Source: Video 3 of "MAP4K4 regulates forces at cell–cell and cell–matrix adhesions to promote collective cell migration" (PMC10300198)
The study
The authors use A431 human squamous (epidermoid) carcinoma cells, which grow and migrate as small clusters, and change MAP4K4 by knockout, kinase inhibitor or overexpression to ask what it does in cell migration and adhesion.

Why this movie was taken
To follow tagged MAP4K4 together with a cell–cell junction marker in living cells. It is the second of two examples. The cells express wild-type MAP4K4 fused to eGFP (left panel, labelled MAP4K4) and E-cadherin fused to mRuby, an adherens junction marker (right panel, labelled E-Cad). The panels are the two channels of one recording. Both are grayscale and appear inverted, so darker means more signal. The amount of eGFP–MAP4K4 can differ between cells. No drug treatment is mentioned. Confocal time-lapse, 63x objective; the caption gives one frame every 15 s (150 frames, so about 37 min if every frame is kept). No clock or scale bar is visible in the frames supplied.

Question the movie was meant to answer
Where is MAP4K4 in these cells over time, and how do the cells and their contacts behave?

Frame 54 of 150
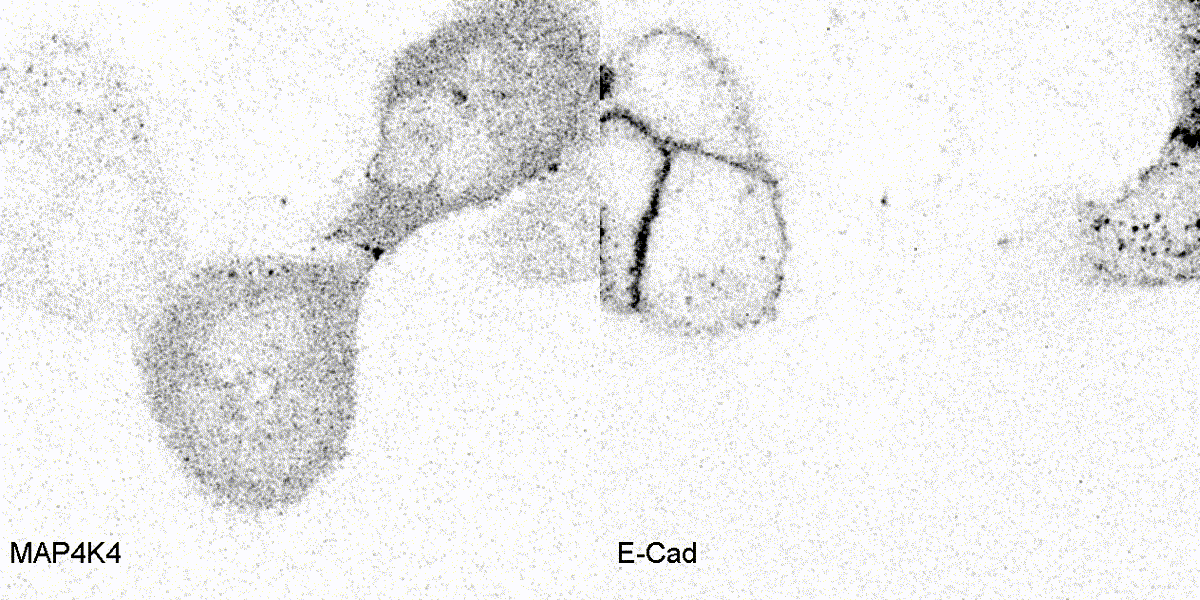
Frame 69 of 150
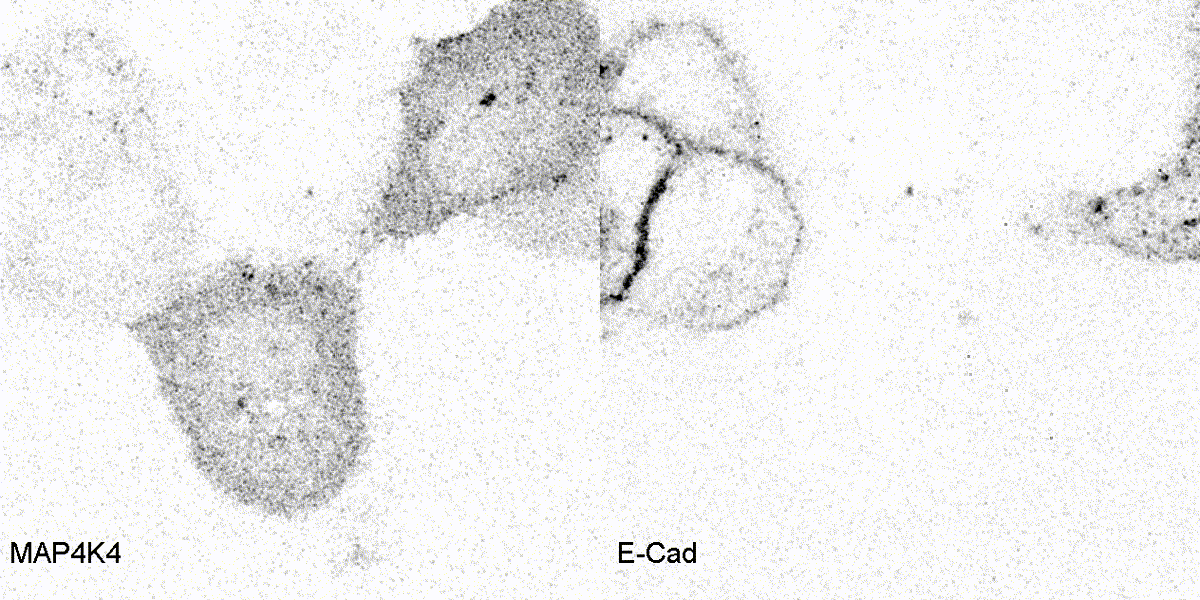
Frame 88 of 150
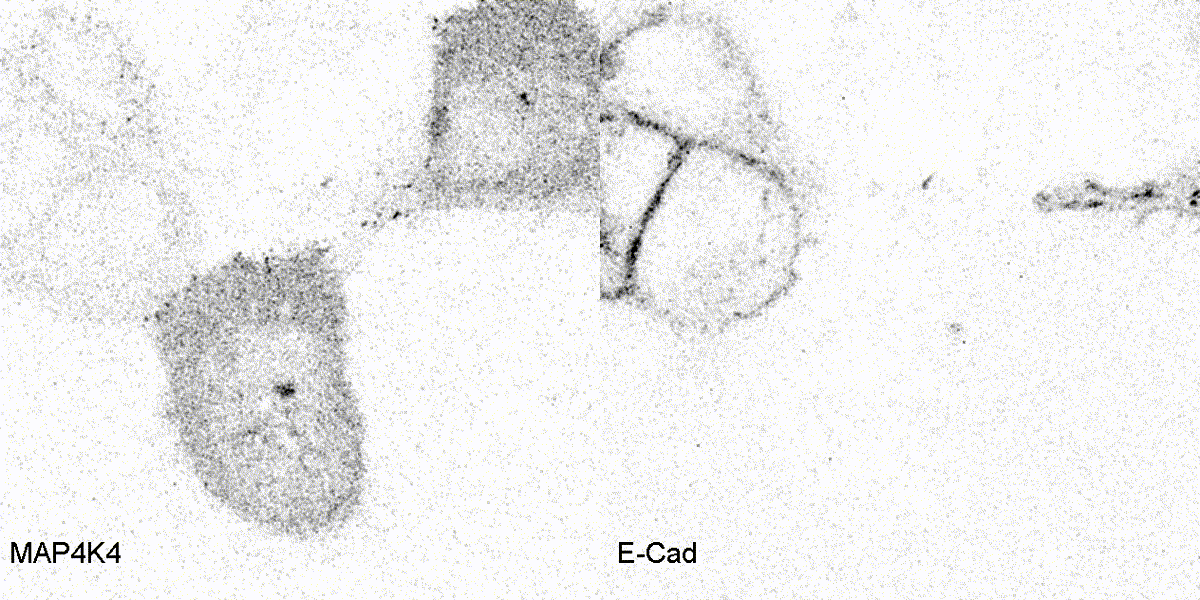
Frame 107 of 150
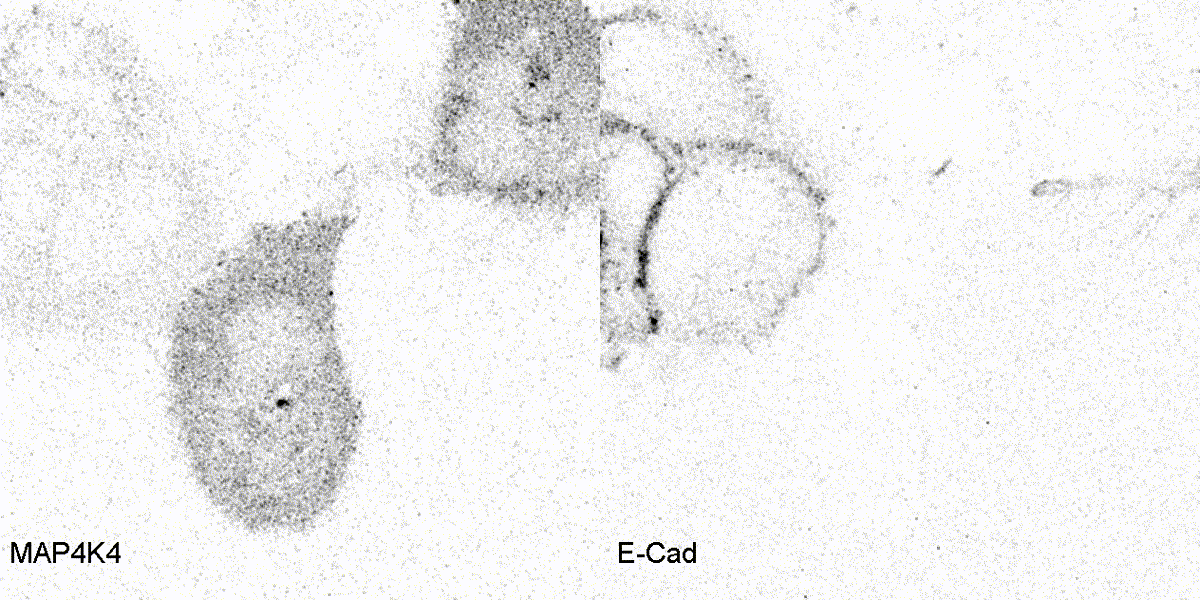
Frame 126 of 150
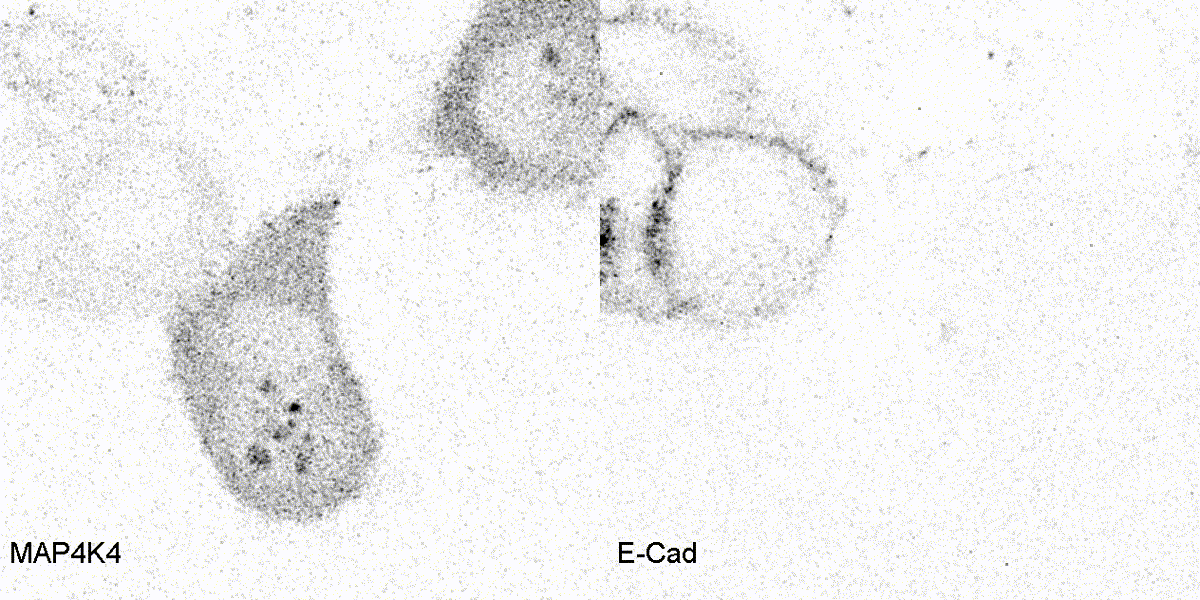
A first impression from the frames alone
MAP4K4 puncta line a second contact after the first one fails. Frames: after the bridge parts, MAP4K4 puncta appear along the lower cell's border with its remaining neighbour, clearest around 73-98, with far fewer on its free edge. Tagged E-cadherin stays on the facing edge. Inference: load may shift to the remaining contact and recruit MAP4K4, or a freed pool may redistribute. The same contact begins to peel later (137-145), so puncta could mark contacts that are about to weaken. Clustering coexists with E-cadherin for minutes, which argues against immediate cadherin clearance.

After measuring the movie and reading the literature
MAP4K4 dots on a side contact, cause unknown
In one cell, after most of its link to one neighbour is gone, small dots of the kinase MAP4K4 line its contact with another neighbour for about nine minutes; part of this follows how sharply the contact is imaged, and neither transferred load nor transferred protein has been tested.

The tests that would decide the cause, a tension marker, a z-stack and repeated cuts, cannot be run on these movies. What follows is one cell and one event.

The lower MAP4K4-rich cell touches more neighbours than the panels suggest. At high gain its upper edge faces a third, almost unlabelled cell; the E-cadherin-bearing neighbour touches only the upper left. The first reader merged the two. Several of the most conspicuous dots at frames 69-98 face the unlabelled cell, and that edge carried dots from the start.

The narrower observation holds. On the true E-cadherin contact, bright MAP4K4 covers 10% of the length in frames 69-105, in 34 of 37 frames, against 2.7% of the free edge. It is not bleed-through. MAP4K4 dots and E-cadherin therefore share this contact for minutes.

Was it new after the split? Partly. In frames 1-15 the contact was also bright, over 12% of its length, but no more than a cytoplasm control, and mostly as one patch at its upper corner. With the corner removed, the bright fraction is 0.8% early and 4.8% later. This check went against my first reading that the dots were equally dense before.

The second measurement points the other way. Dots appear when the contact is crisp and vanish when it is broad (rho -0.65 with E-cadherin ridge width). At matched sharpness the bright fraction is the same before and after the split (8.6% and 9.5%), although the number of clusters is about twice as high afterwards. One optical plane cannot separate a tilted contact hiding dots from a remodelling contact gathering them. I infer that geometry and local remodelling explain most of the change. Load transfer and a freed pool remain possible and untested.

Nor do the dots clearly forecast peeling: the contact is nearly clear in frames 106-130, before it shortens, with only a brief return at 131-140.

In the companion movie, MAP4K4 at the remaining corner triples while the middle contact empties, which looks supportive. The kymograph shows existing dots sliding together while the total falls, so this is convergence and not recruitment. Videos 5 and 6 cannot resolve dots.

The paper already reports MAP4K4 at adherens junctions, retraction fibres and detaching interfaces, and told reviewers that recruitment could not be precisely quantified. Fig 4 shows that losing MAP4K4 raises junction tension, not that tension recruits it. Left as new is a single timed episode at a side contact.

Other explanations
1. Load moves from the failed bridge to A and recruits MAP4K4 (about 15%). For: dots spread along A are mostly post-split; return begins at about 62-70, soon after the bright bridge is gone. Against: same hot fraction at matched sharpness; no tension marker; no laser cut; one event. Missing tests: tension reporter, z-stack, repeated cuts. None can be run on these movies.
2. Freed MAP4K4 redistributes (about 10%). For: order of events. Against: the bridge signal fell steadily over frames 15-60 with A empty; an internal cluster grows from about frame 70. V2's apparent shift is puncta sliding, with total falling.
3. Local remodelling or co-clustering of contact A unrelated to the bridge (overlaps the main account, about 15% alone). For: E-cadherin on A rises from 46 to 68 (61-65 to 81-85). Against: along-contact MAP4K4/E-cadherin correlation is near 0 at 76-90, although 0.53-0.67 at 91-100.
4. Dots forecast peeling: against, A is nearly clear over 106-130 (0.015) before peeling at 137-145; a short reappearance at 131-140 (0.05) leaves a weak possibility.
5. Bleed-through excluded; pure noise unlikely given persistence and contrast with 16-60.

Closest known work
PMC10300198 (source, opened) is nearest: same protein at the same kind of junction, with beta-catenin or E-cadherin, and at detaching interfaces. What is left is only the timing of dots at a side contact, in one cell.
PMC6718686 (opened): Drosophila Msn::YFP enriched at the border-cell cluster periphery and on vesicles; no contact-loss event.
PMC4703891 and PMC9685415: search listings only, not opened. Six searches found no report of MAP4K4 moving to a second contact after a first parts.

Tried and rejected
First automatic segmentation discarded: neighbour mask crept along the cell and the filter marked convex edges. My earlier reading that puncta were equally dense before the split was rejected after trimming the corner. V2 gap-area measurement failed (returned about 0) and is not used. V2 corner rise rejected as recruitment. Global focus drift alone rejected. Background is steady and no repeated frames were found. Contact A ends are hand-placed and interpolated, so brief fluctuations (76-80, 91-93) are not interpreted.

